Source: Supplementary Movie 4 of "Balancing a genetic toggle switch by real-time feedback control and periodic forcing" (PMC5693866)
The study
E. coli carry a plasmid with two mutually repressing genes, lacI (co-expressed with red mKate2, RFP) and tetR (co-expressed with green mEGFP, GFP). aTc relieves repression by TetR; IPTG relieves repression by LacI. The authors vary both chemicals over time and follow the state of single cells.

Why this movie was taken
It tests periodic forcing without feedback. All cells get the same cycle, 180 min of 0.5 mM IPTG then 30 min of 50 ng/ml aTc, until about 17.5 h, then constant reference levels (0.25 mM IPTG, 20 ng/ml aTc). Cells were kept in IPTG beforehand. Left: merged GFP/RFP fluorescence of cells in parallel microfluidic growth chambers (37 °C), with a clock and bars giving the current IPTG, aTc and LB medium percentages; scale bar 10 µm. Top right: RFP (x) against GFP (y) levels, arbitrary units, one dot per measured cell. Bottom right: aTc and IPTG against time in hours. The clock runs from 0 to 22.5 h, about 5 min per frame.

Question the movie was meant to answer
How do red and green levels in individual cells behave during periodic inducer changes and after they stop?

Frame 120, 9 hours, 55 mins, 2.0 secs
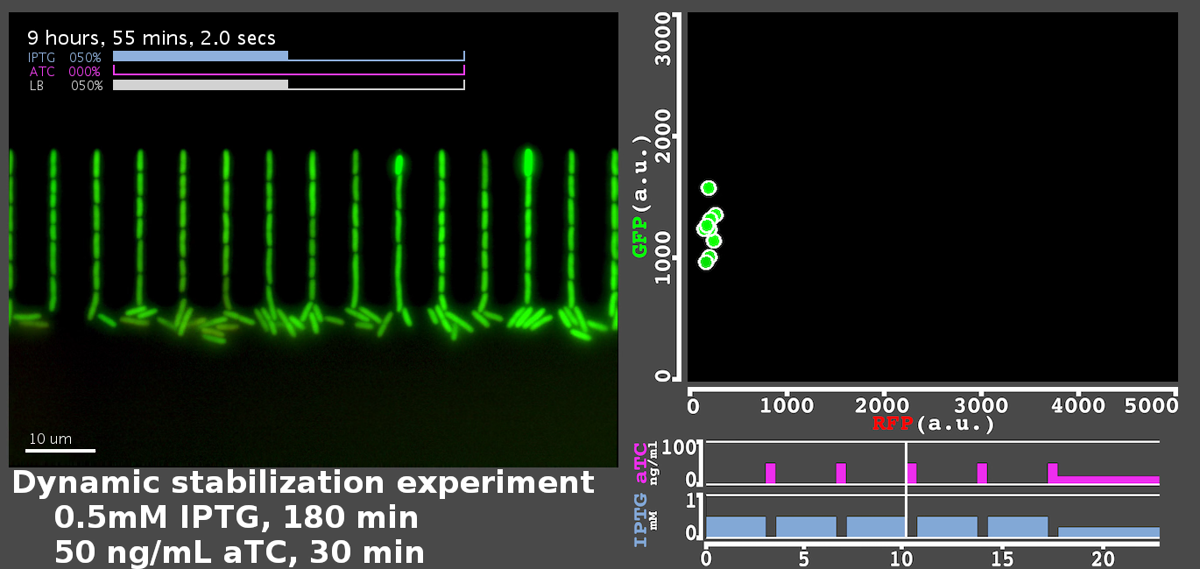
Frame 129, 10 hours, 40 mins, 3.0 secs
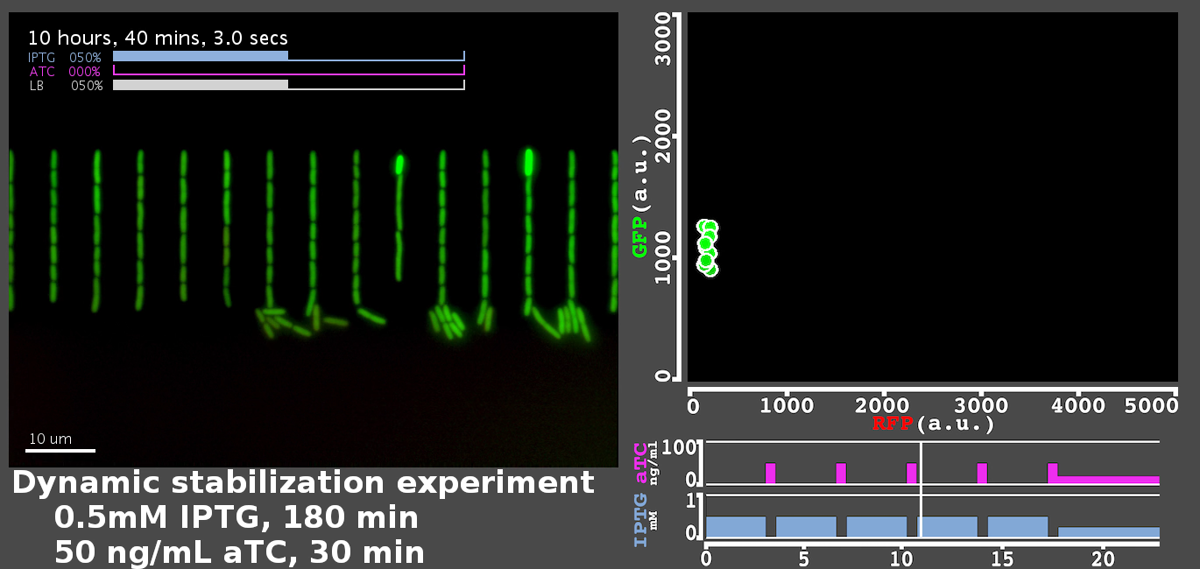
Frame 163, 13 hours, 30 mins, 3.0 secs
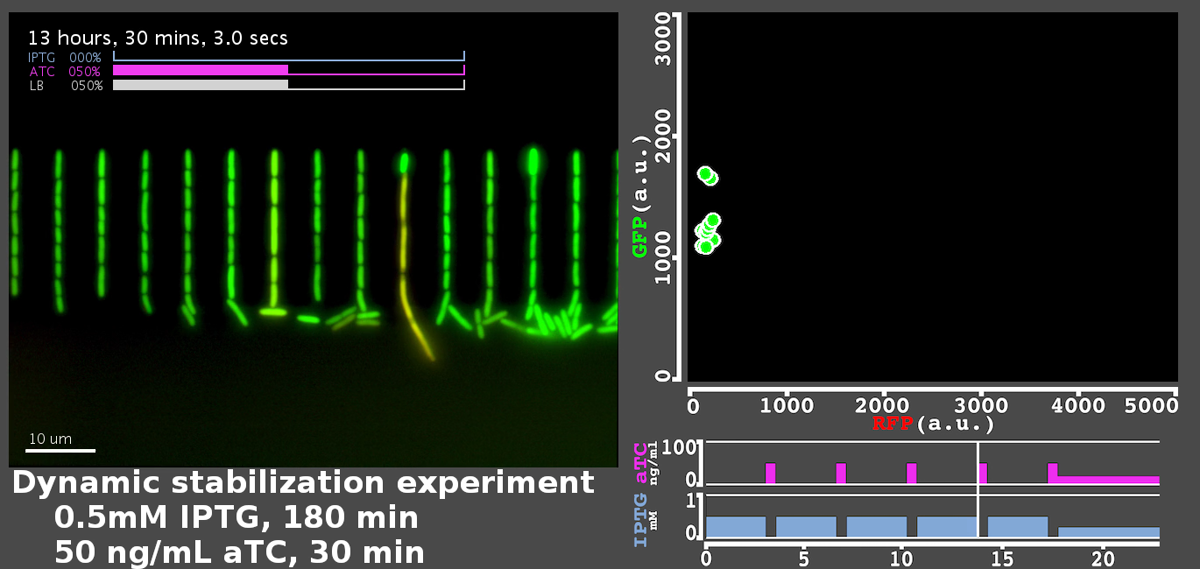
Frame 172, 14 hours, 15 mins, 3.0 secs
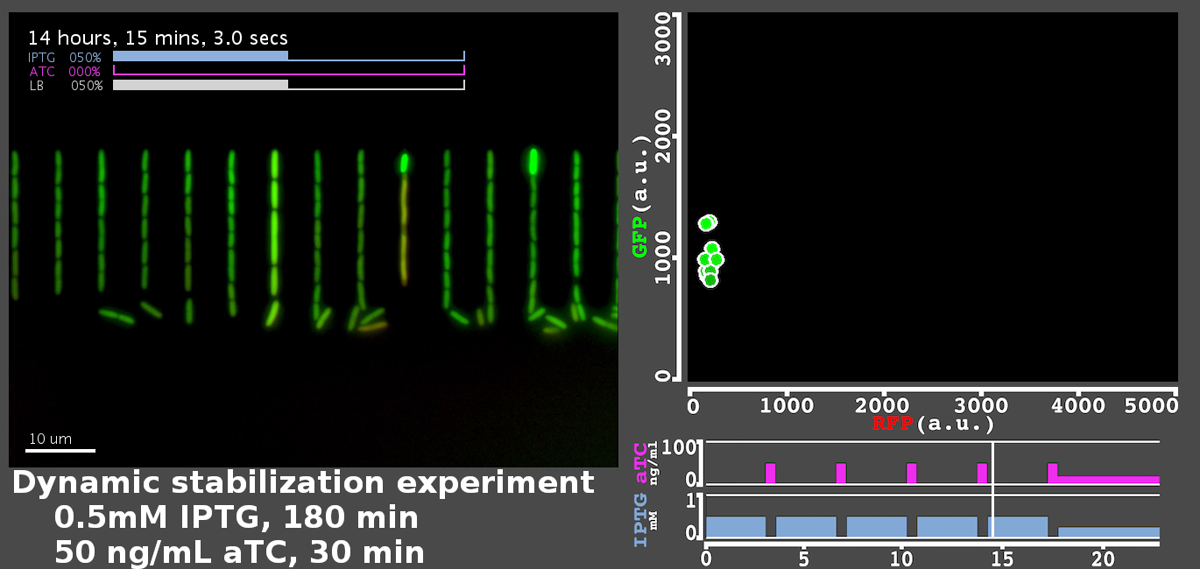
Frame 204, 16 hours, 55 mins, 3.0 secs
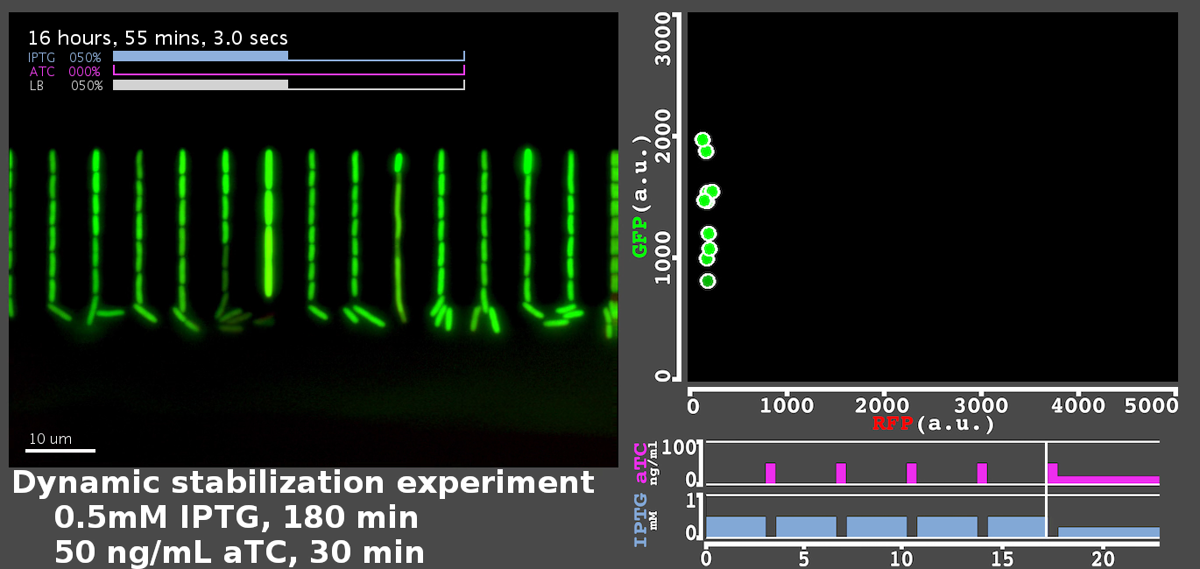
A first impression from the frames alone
File-specific response bias seems to outlast several resets and to match final fate. Frames: the file next to the first swollen cell stays among the least RFP-rich at about 7 h 40, 8 h 20, 11 h 30, 12 h 10 and 15 h 25, and ends TetR-dominant. Its neighbour is clearly more RFP-rich at each of those times, has the strongest RFP cells in this group at 18 h 15, and ends LacI-dominant. In the first cycle (4 h 30 to 5 h 05) the order was the opposite. Between pulses both files look equally GFP-dominant. Knowledge: at a roughly 35 min doubling, diluting reporters should lose most memory of a pulse over a 3.5 h cycle. Inference: a slower hidden variable in the closed-end lineage, such as plasmid copy number, residual repressor, a mutation or chamber-specific inducer access, may bias both the forced excursions and the choice after release. Other files look less consistent and this is one pair, so chance is possible. It would still refine the notes' view that starting GFP only loosely predicts fate.

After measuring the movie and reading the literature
Cell lineages carry pulse bias to next pulse
Bacterial lineages given the same repeated chemical pulses tend to keep their rank in red-versus-green response from one pulse to the next, but in this movie that rank does not reliably foretell the state they choose once the pulses stop.

What counts against the claim comes first. The pair was chosen by eye, and a shuffle of files finds an equally well-separated neighbouring pair 16% of the time. The match to final fate rests on 4 green and 9 red files and loses significance when four cycles are allowed for (p=0.075; 0.24 with the 10 files that fit the paper's plotted dots). No cause could be tested.

What is seen: file 12 is redder than file 11 at all six cited times in cycles 2-4, and the two end in opposite states. Cycle 1 was a tie in ratio, not an opposite order, and one trough differed (0.05 vs 0.13).

The wider question is whether files keep rank between pulses. In Movie 4, across 13 usable files, mean correlation between successive peaks is 0.40 (p=0.006), between 0.29 and 0.51 when any one file is dropped, and 0.30 (p=0.044) without the pair; in the smaller 10-file set without the pair it is 0.27 (p=0.11). The last transition shows none (0.07). In Movie 3, 8 files give 0.70 (p=0.0003) with nothing left by three cycles. So carry-over across one pulse is present in 2 of 2 periodic movies. In Movie 4 its decay is suggestive only.

Cycles 1-3 do not predict fate (AUC 0.50-0.56). The last does best (0.92), but file 14 responds weakly throughout and ends red, and files 3 and 6 responded well early and ended green. This argues against a permanent mutation or chamber defect.

I re-simulated the switch with the paper's parameters in simplified form. For the Movie 4 cycle, intrinsic noise gives less carry-over than seen (0.22, p=0.10), and a bias drifting over 3-6 h comes closer. For the Movie 3 cycle, noise alone already gives 0.57, compatible with the observed 0.70, and no version reproduces its fast loss. A hidden slow variable is therefore possible, not required. Plasmid copy number is one candidate (10-12 copies; p15A copy number varies widely). Hidden LacI is unlikely, because the sequence reads as an mKate2-linker-lacI fusion, so red reports it (inference). Adjacent chambers are not alike and RFP decay rate does not track peak.

Fig. 4f and Supplementary Fig. 9c plot these cells without identity, and the text I read mentions heterogeneity only. The nearest paper opened, PMC7932692, already shows decaying inheritance in E. coli. What is left is a small new case: one-pulse carry-over in about twenty lineages, cause unknown.

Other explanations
1) Residual state of the switch plus intrinsic noise, no hidden variable: ~35%. For: Movie 3 lag-1 is explained (p=0.11); measured RFP half-times are mostly 38-58 min, so residue survives. Against: Movie 4 lag-1 is above its mean (p=0.10); next peak given previous peak does not depend positively on trough ratio (partial r -0.14, against 0.34 for previous peak given trough), though these are noisy pooled correlations of the visible state.
2) Stable lineage trait (mutation, fixed copy number, fixed chamber property): ~8%. Against: 2 of the persistently low files (2 in cycles 1-3, 14 in all four) end red, while 3 and 6 were mid-to-high in cycles 1-3 and end green; cycles 1-3 AUC 0.50-0.56, where a fixed bias in the model gives 0.78 or more; Movie 3 lag-3 p=0.002-0.017 under fixed bias.
3) Chamber gradient in inducer: ~4%. Adjacent-chamber r -0.16 and -0.07; relatives in one chamber diverge.
4) Growth rate: ~3%. Decay rate vs peak rho -0.25 to 0.27.
5) Chance or artefact for the population effect: ~10%. For: effect rests on 13 lineages, falls to p=0.11 in 8 files without the pair, and is absent in the last transition. Against: all four full-set permutation tests p<=0.016 and Movie 3 p=0.0003. For the hand-picked pair and its fate match, chance remains fully open (p=0.156).

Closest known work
Nearest, opened in part: PMC7932692 (Vashistha, Kohram and Salman 2021), sister-cell machine in E. coli: non-genetic inheritance is property specific, ~10 generations for size and cycle time but about two or fewer for plasmid-borne GFP concentration. Same: decaying inherited differences between lineages. Different: no toggle, pulses or fate. Left as new: rank carry-over of a forced toggle response across one 150-210 min cycle (roughly 4-5 cell cycles at the paper's ~42 min).
PMC5693866 (source; opened): same data, heterogeneity acknowledged, no per-lineage analysis.
PMC7935883 (opened in part): p15A copy number varies widely between cells (mean 9, SD 11); a plausible carrier, not lineage memory.
PMC8624834 (opened in part): theory of toggle switches with cell heterogeneity; no lineage data.
PMC4750204, PMC6783536 (listings only, not opened): cell-cycle noise; transient hysteresis.

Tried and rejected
The pair as evidence by itself (p=0.156). Fate prediction as established (corrected p 0.075-0.37). A significant decay of memory in Movie 4 (bootstrap includes zero in all four variants). A hidden variable as required (Movie 3 lag-1 fits noise alone). A fixed trait, chamber gradient and growth rate. State just before release (f209-212) predicted fate with AUC 0.72 (13 files) and 0.90 (10 files), so it depends on file choice. Display: image is a background-clipped merged RGB; ratios are used as ranks within a frame, not absolute. Plot dots: 9-10 detected per frame, 3 green at the end; matching them to files 3, 6 and 11 is inference.

